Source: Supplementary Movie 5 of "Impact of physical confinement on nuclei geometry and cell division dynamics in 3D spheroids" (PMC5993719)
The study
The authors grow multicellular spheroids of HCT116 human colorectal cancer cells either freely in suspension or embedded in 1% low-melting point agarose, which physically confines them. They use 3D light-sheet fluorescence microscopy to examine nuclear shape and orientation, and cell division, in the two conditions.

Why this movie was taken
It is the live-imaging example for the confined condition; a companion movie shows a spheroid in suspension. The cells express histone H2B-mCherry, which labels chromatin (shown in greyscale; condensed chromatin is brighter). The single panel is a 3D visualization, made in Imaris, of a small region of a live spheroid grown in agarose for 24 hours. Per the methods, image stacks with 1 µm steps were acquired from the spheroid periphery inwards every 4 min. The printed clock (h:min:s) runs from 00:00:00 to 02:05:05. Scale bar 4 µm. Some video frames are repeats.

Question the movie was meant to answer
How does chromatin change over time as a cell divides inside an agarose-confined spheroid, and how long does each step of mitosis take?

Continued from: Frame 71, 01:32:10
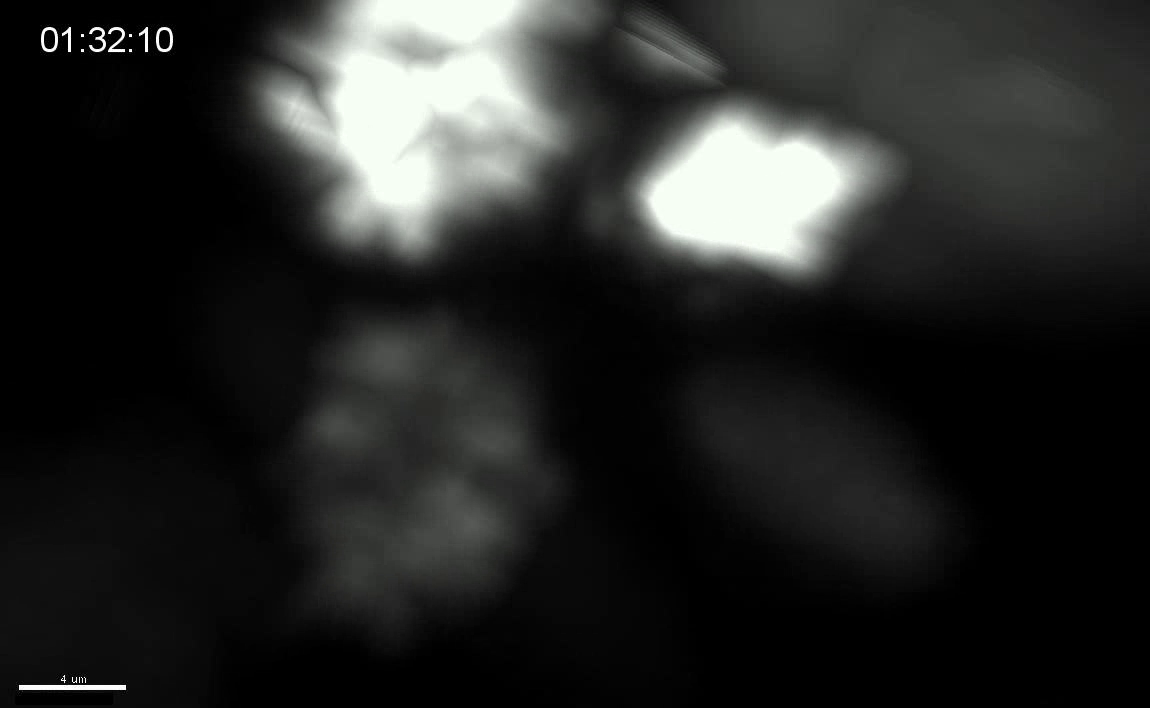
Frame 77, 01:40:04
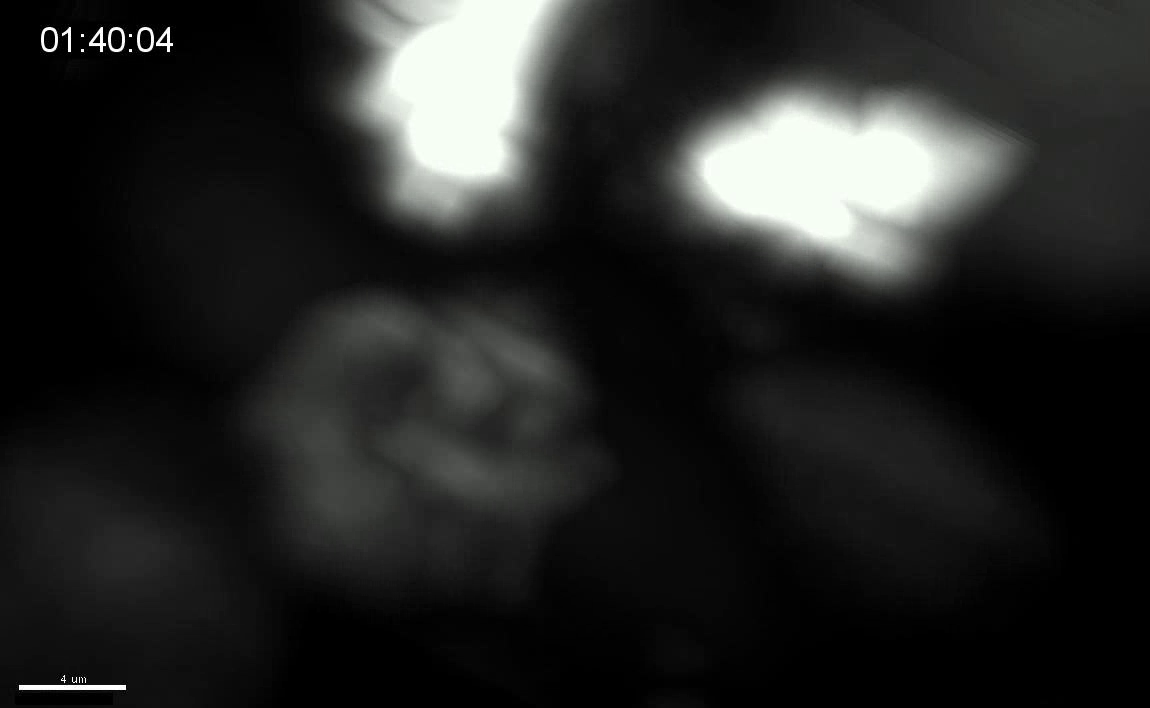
The central cell may be starting anaphase, seen nearly along its spindle. Its chromatin became a rounder, more even disc at 01:36:07 and is now a smooth curved rim on one side, with separate thick bars lying across the other, about 13 by 10.5 µm in all. Two sister sets that have just parted, one partly in front of the other, would look like this; a suspension cell in the companion movie shows a similarly interlocked pair just before its daughters stand apart. No clear gap yet divides the sets, so a tilted ring-shaped plate before anaphase remains possible, about 82 minutes after condensation became clear. A return to prophase is not needed to explain the rounded outline, since free chromosome arms and a ring have already been visible for over half an hour.

The brightest cell is probably gathering its chromosomes toward a plate: its mesh, about 11 µm across at 01:32:10, became a narrower mass with one separate arm by 01:36:07, and is now a column 5-6 µm wide with no arm in view. That would suit a plate forming edge-on, but the mass runs out of view, so drift or rotation could also narrow it.

The bright neighbour lengthens to about 13 µm and gains a notch between lobes, but stays joined, so anaphase is not established. The smooth right-hand nucleus drifts and fades while another emerges opposite, showing that spheroid movement still contributes.

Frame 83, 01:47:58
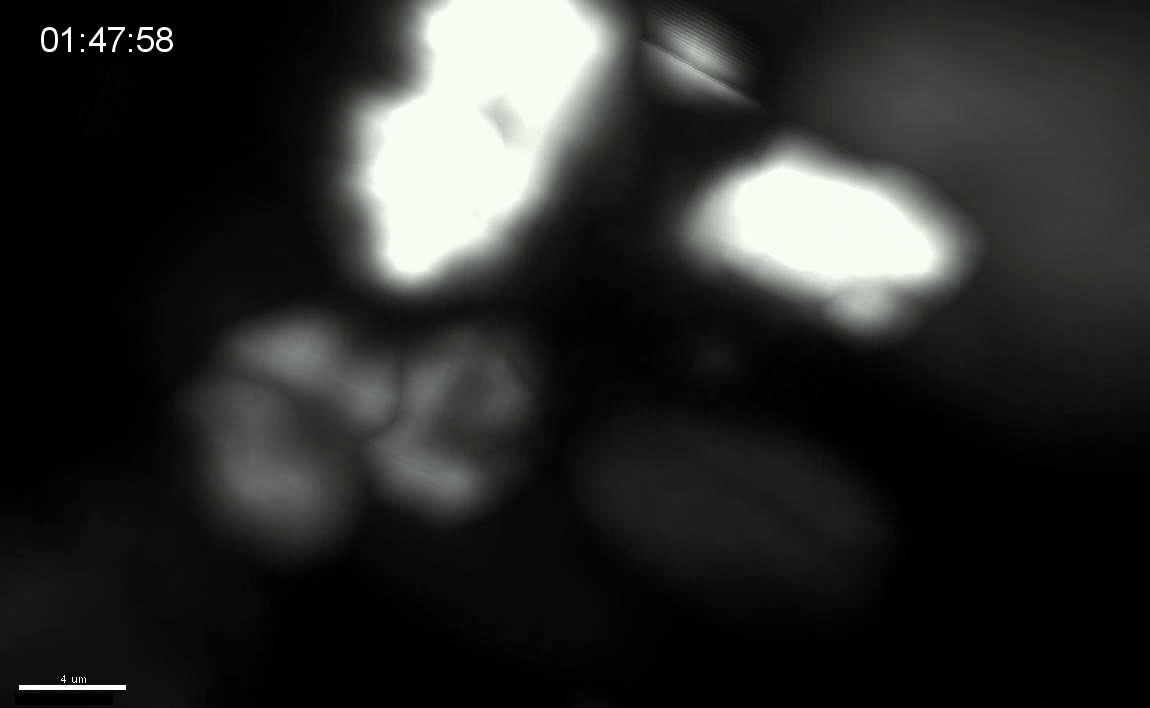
The central cell has probably passed through anaphase: its chromatin, one arrangement at 01:40:04, was divided by dark gaps at 01:44:01 and by 01:47:58 is two smoother, brighter groups, about 9 and 7 µm long, separated by a cleft under 1 µm wide. Separase has probably cut cohesin, letting spindle microtubules draw the sisters apart. No edge-on plate or parallel bars preceded this, but a ring-shaped plate lying face-on would first separate toward and away from the viewer, hiding both. The smaller group is itself a little ring around a dim centre, a form that daughter chromatin also takes in the companion suspension movie. On this reading, clear condensation to separation took about 82-86 minutes. Missegregation remains possible because the groups are unequal and the larger is cleft; slippage into a lobed nucleus, fragmentation or overlapping nuclei are now less likely.

The bright neighbour's two lobes have merged into a compact bar about 10 by 5 µm, arguing against the lobes being separating sisters. It looks like a metaphase plate seen nearly edge-on, with a small knob that is probably an unaligned chromosome.

The brightest cell has widened again, so its narrowing was not secure plate formation. The smooth right-hand nucleus drifts about 6 µm; movement and changing depth still contribute.

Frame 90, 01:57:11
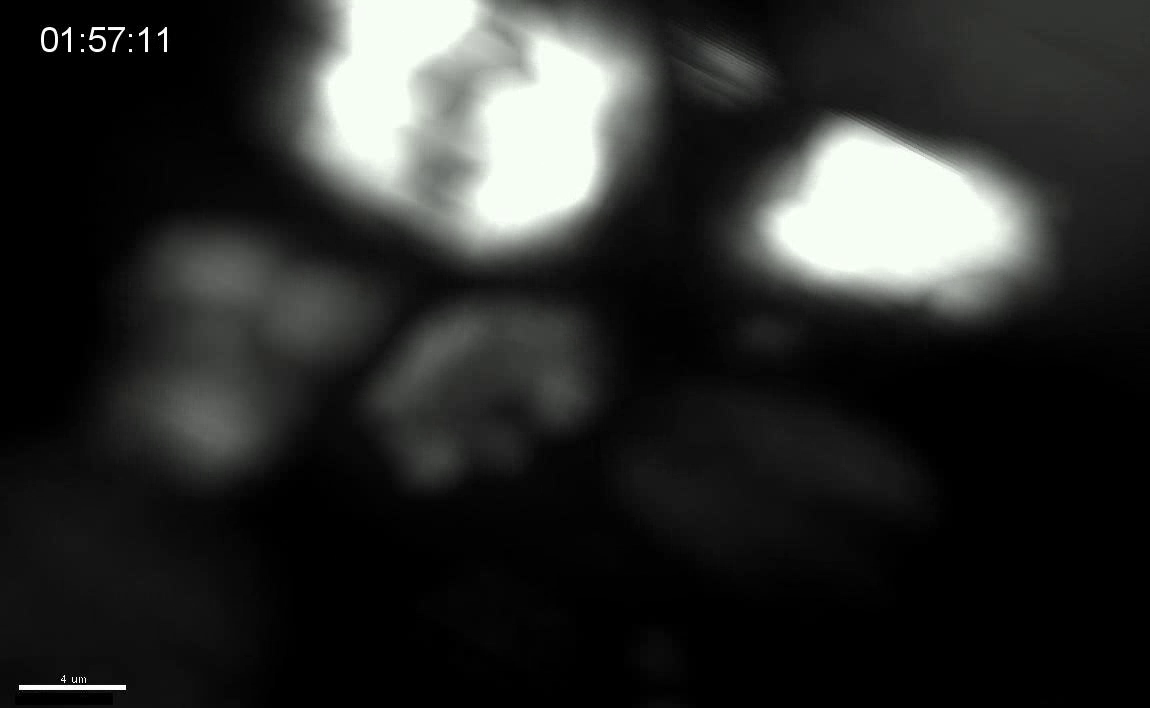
The brightest cell may be starting anaphase. Its broad column at 01:47:58 became a finger-edged mass with small dim pockets by 01:53:14, and is now two bright, roughly parallel blocks about 4-5 µm thick, separated by a dimmer gap of about 2.5 µm. This would fit separase cleaving cohesin and kinetochore fibres drawing the sisters apart. However, signal persists in the gap and joins the blocks below, and no clear plate came just before. A broad chromosome ring with a hollow centre, like the study's confined plate, fits as well.

The central cell's two groups are moving apart as daughters should: they lay about 6-7 µm apart, centre to centre, through 01:53:14 and are now about 9 µm apart. They moved in different directions, so simple drift does not explain it. Spindle elongation, or daughter cells rounding away from each other, probably adds this distance. Their shapes remain unequal, one a curved rim and the other three blurred lobes, so missegregation is not excluded.

The bright neighbour keeps its plate-like bar and knob, consistent with metaphase waiting on an unaligned chromosome.

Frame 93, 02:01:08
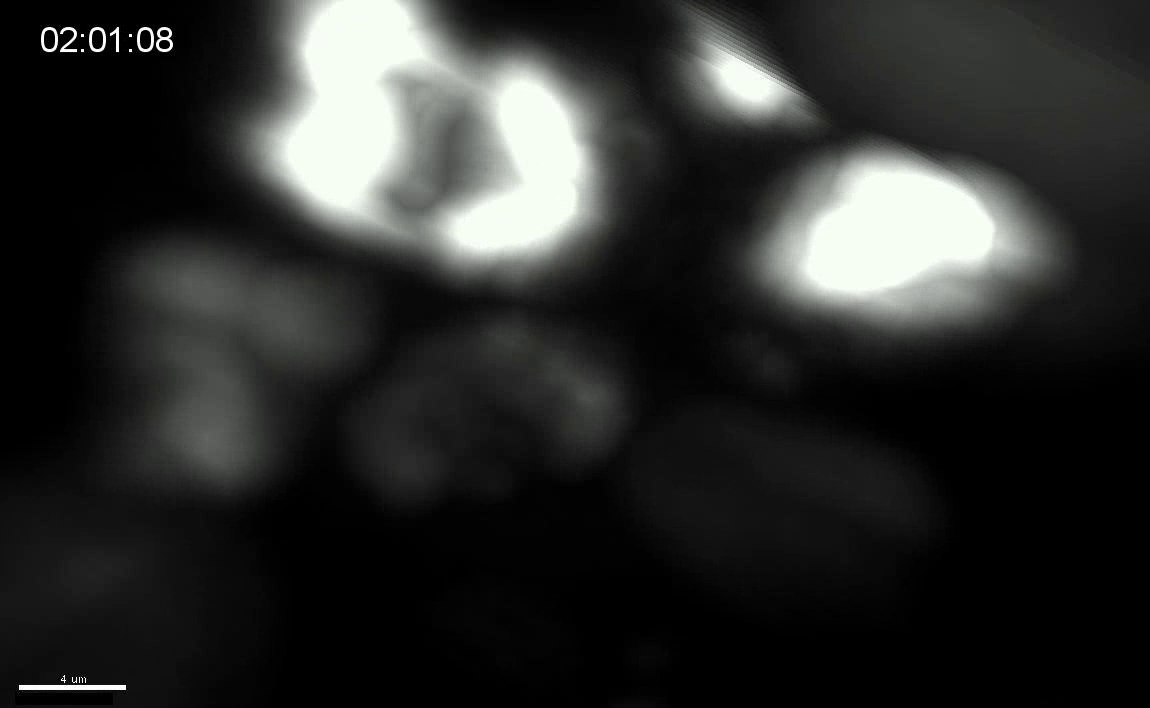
The brightest cell's anaphase now looks less secure. The dim gap between its two chromatin blocks widens from about 2.5 to 4 µm, but their centres move only from about 6.4 to 7.2 µm apart and the whole figure lengthens by about 1 µm, so much of the gap comes from the blocks thinning; one block also hooks toward the other at its lower end. In the companion suspension movie, sisters reach 9-13 µm apart within one or two samples of leaving the plate. Chromosomes ringed around a spindle, with a hollow centre, therefore fit at least as well. Slowed or tilted anaphase remains possible.

The central cell's two chromatin groups are now about 10 µm apart and separating little further, while they dim and smooth. One broadens into an arch and the other's three lobes blur together. This probably shows chromosomes beginning to decondense in telophase, although loss of depth would also dim them.

The bright neighbour's bar has become more rounded and its knob is no longer distinct. The last chromosome may have joined the plate, or the plate has tilted. A bright body already cut by the edge of the imaged volume drifts further in.

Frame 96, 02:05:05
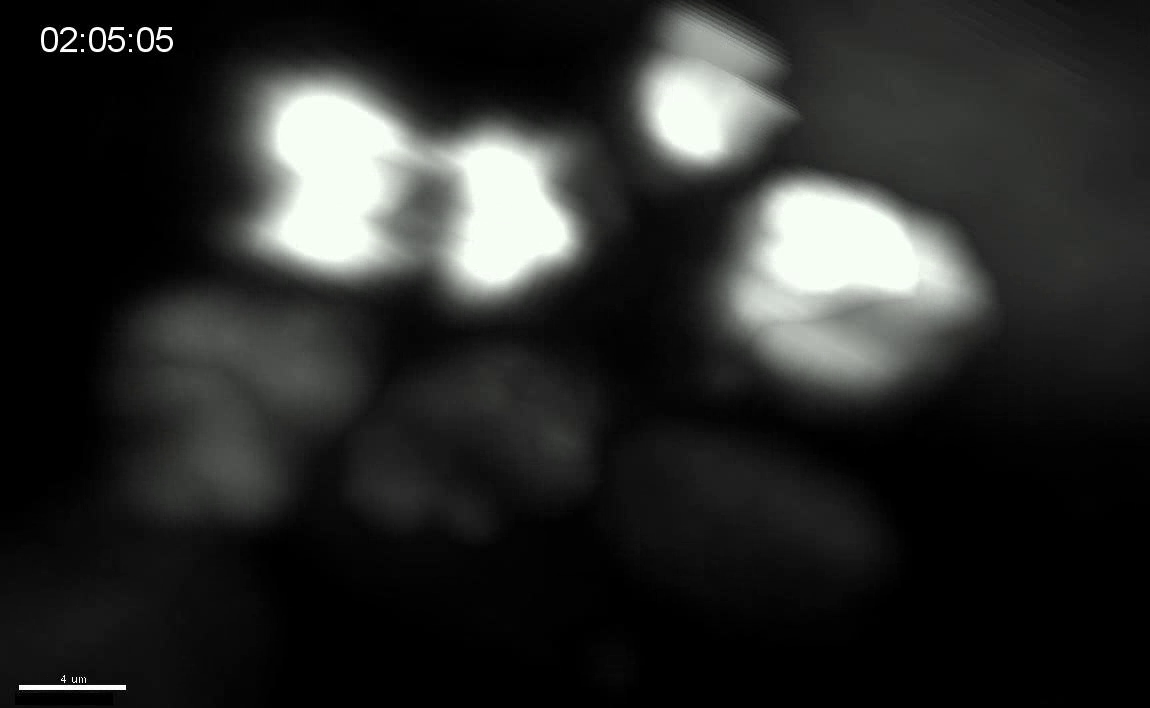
The brightest cell's stage is still unsettled between slow anaphase and a hollow chromosome ring. The hook across its gap is gone, leaving two compact chromatin blocks, about 7 and 5.5 µm long and 4-5 µm thick, lying side by side like sister sets. Two dimmer strands still join them, one at each end of the gap, so together they enclose a dark centre; these could be trailing arms or lagging chromosomes, or the thinner sides of a ring. The centres are about 6.7 µm apart, no farther than four minutes ago, whereas separating sisters in the companion suspension movie are 9-13 µm apart. Lack of progress counts against an ordinary anaphase.

The central cell's two groups remain about 9 µm apart as their lobes fill in to diffuse, more equal bodies, each about 9 µm long. This fits daughter nuclei decondensing in telophase, about 21 minutes after the chromatin first appeared divided and 107 after condensation became clear. Neither the new envelopes nor cytokinesis is labelled, so two separate cells are inferred.

The bright neighbour shows dimmer bands beside its core, perhaps a tilted plate or early separation. The movie ends before its outcome is visible.

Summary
Condensin compacts replicated chromosomes, spindle microtubules gather them, and the anaphase-promoting complex lets sisters separate once all kinetochores are attached. H2B-mCherry reports only the chromatin; the spindle, envelope and gel's mechanical effect are inferred.

The central HCT116 cell began with a smooth, diffuse nucleus. Its chromatin was clumped by 00:18:26, rearranged through bars and rods, and opened by 00:59:15-01:03:12 into a ring about 15-16 µm across, probably a forming plate seen face-on. It tightened, then divided between 01:40:04 and 01:44:01, perhaps starting just before. The two groups moved from about 6-7 to 9-10 µm apart and became diffuse by 02:05:05, probably as daughter nuclei decondensed.

The brightest cell stayed smooth until 00:31:36, became streaked by 00:36:52 and a jagged mesh by 00:47:24. It ended as two blocks joined by strands, either slow anaphase or a hollow ring. Its bright neighbour went from a jagged mass (00:27:39) to a plate-like bar (01:47:58), its outcome unseen. The right-hand nucleus stayed smooth, so drift alone does not explain these changes.

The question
Largely, for one cell. The frames show chromatin condensing (00:14:29 to 00:27:39), scattered as separate pieces (to about 00:55), ringed (about 00:59 to 01:36), dividing (01:40 to 01:44) and becoming diffuse (02:05:05). In the central cell, clear condensation to the ring took about 41-45 minutes, ring to division about 37-45, and division to the diffuse state about 21. Condensation to division thus took about 82-86 minutes. The ring may be late prometaphase or a ring-shaped metaphase, and envelope breakdown is invisible, so the exact prometaphase and metaphase times remain unmeasured.

In the study's suspension movie, a cell sampled about as often took about 36-40 minutes from first clumps to separated sisters, reaching its ring in about 8. Another, already condensed at the start, divided by about 38-42 minutes. The confined cell was therefore about twice as slow, and most of the extra time came before its ring. This fits mitotic arrest and impaired spindle bipolarity in HCT116 spheroids confined in another device (PMC3848935), but so few cells cannot establish the cause. The brightest cell gives no reliable duration; about 80 minutes separate its first streaks from its two-block form.

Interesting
First, the central cell's ring resembles the study's confined metaphase plate, a broad ring with an empty centre, while its suspension plate is more filled. Yet a suspension cell also passes through a ring. Confinement may prolong a normal stage, perhaps by hindering spindle assembly, rather than create a new shape. My confidence is moderate for the resemblance, low for the cause. Tubulin and kinetochore labels in many cells of both conditions would test it.

Second, three neighbouring cells had probable mitotic chromatin together (01:16:22 to 01:40:04). The bright neighbour, if already mitotic at 00:27:39, spent over 90 minutes without dividing. Slow mitoses overlap more often, so confinement could produce this without synchrony; a shared niche, related cells or chance are alternatives. I am fairly confident of the overlap, not of its cause. Mapping mitoses with a FUCCI reporter and lineage tracking, against randomised positions, would test it.

Third, two dim strands join the brightest cell's chromatin blocks at 02:05:05, whose centres stay about 6-7 µm apart for eight minutes. They could be lagging chromosomes, bridges, or the sides of a ring. My confidence is low. Unsaturated, faster imaging with tubulin and kinetochore labels, plus PICH staining for ultrafine bridges, could distinguish them.

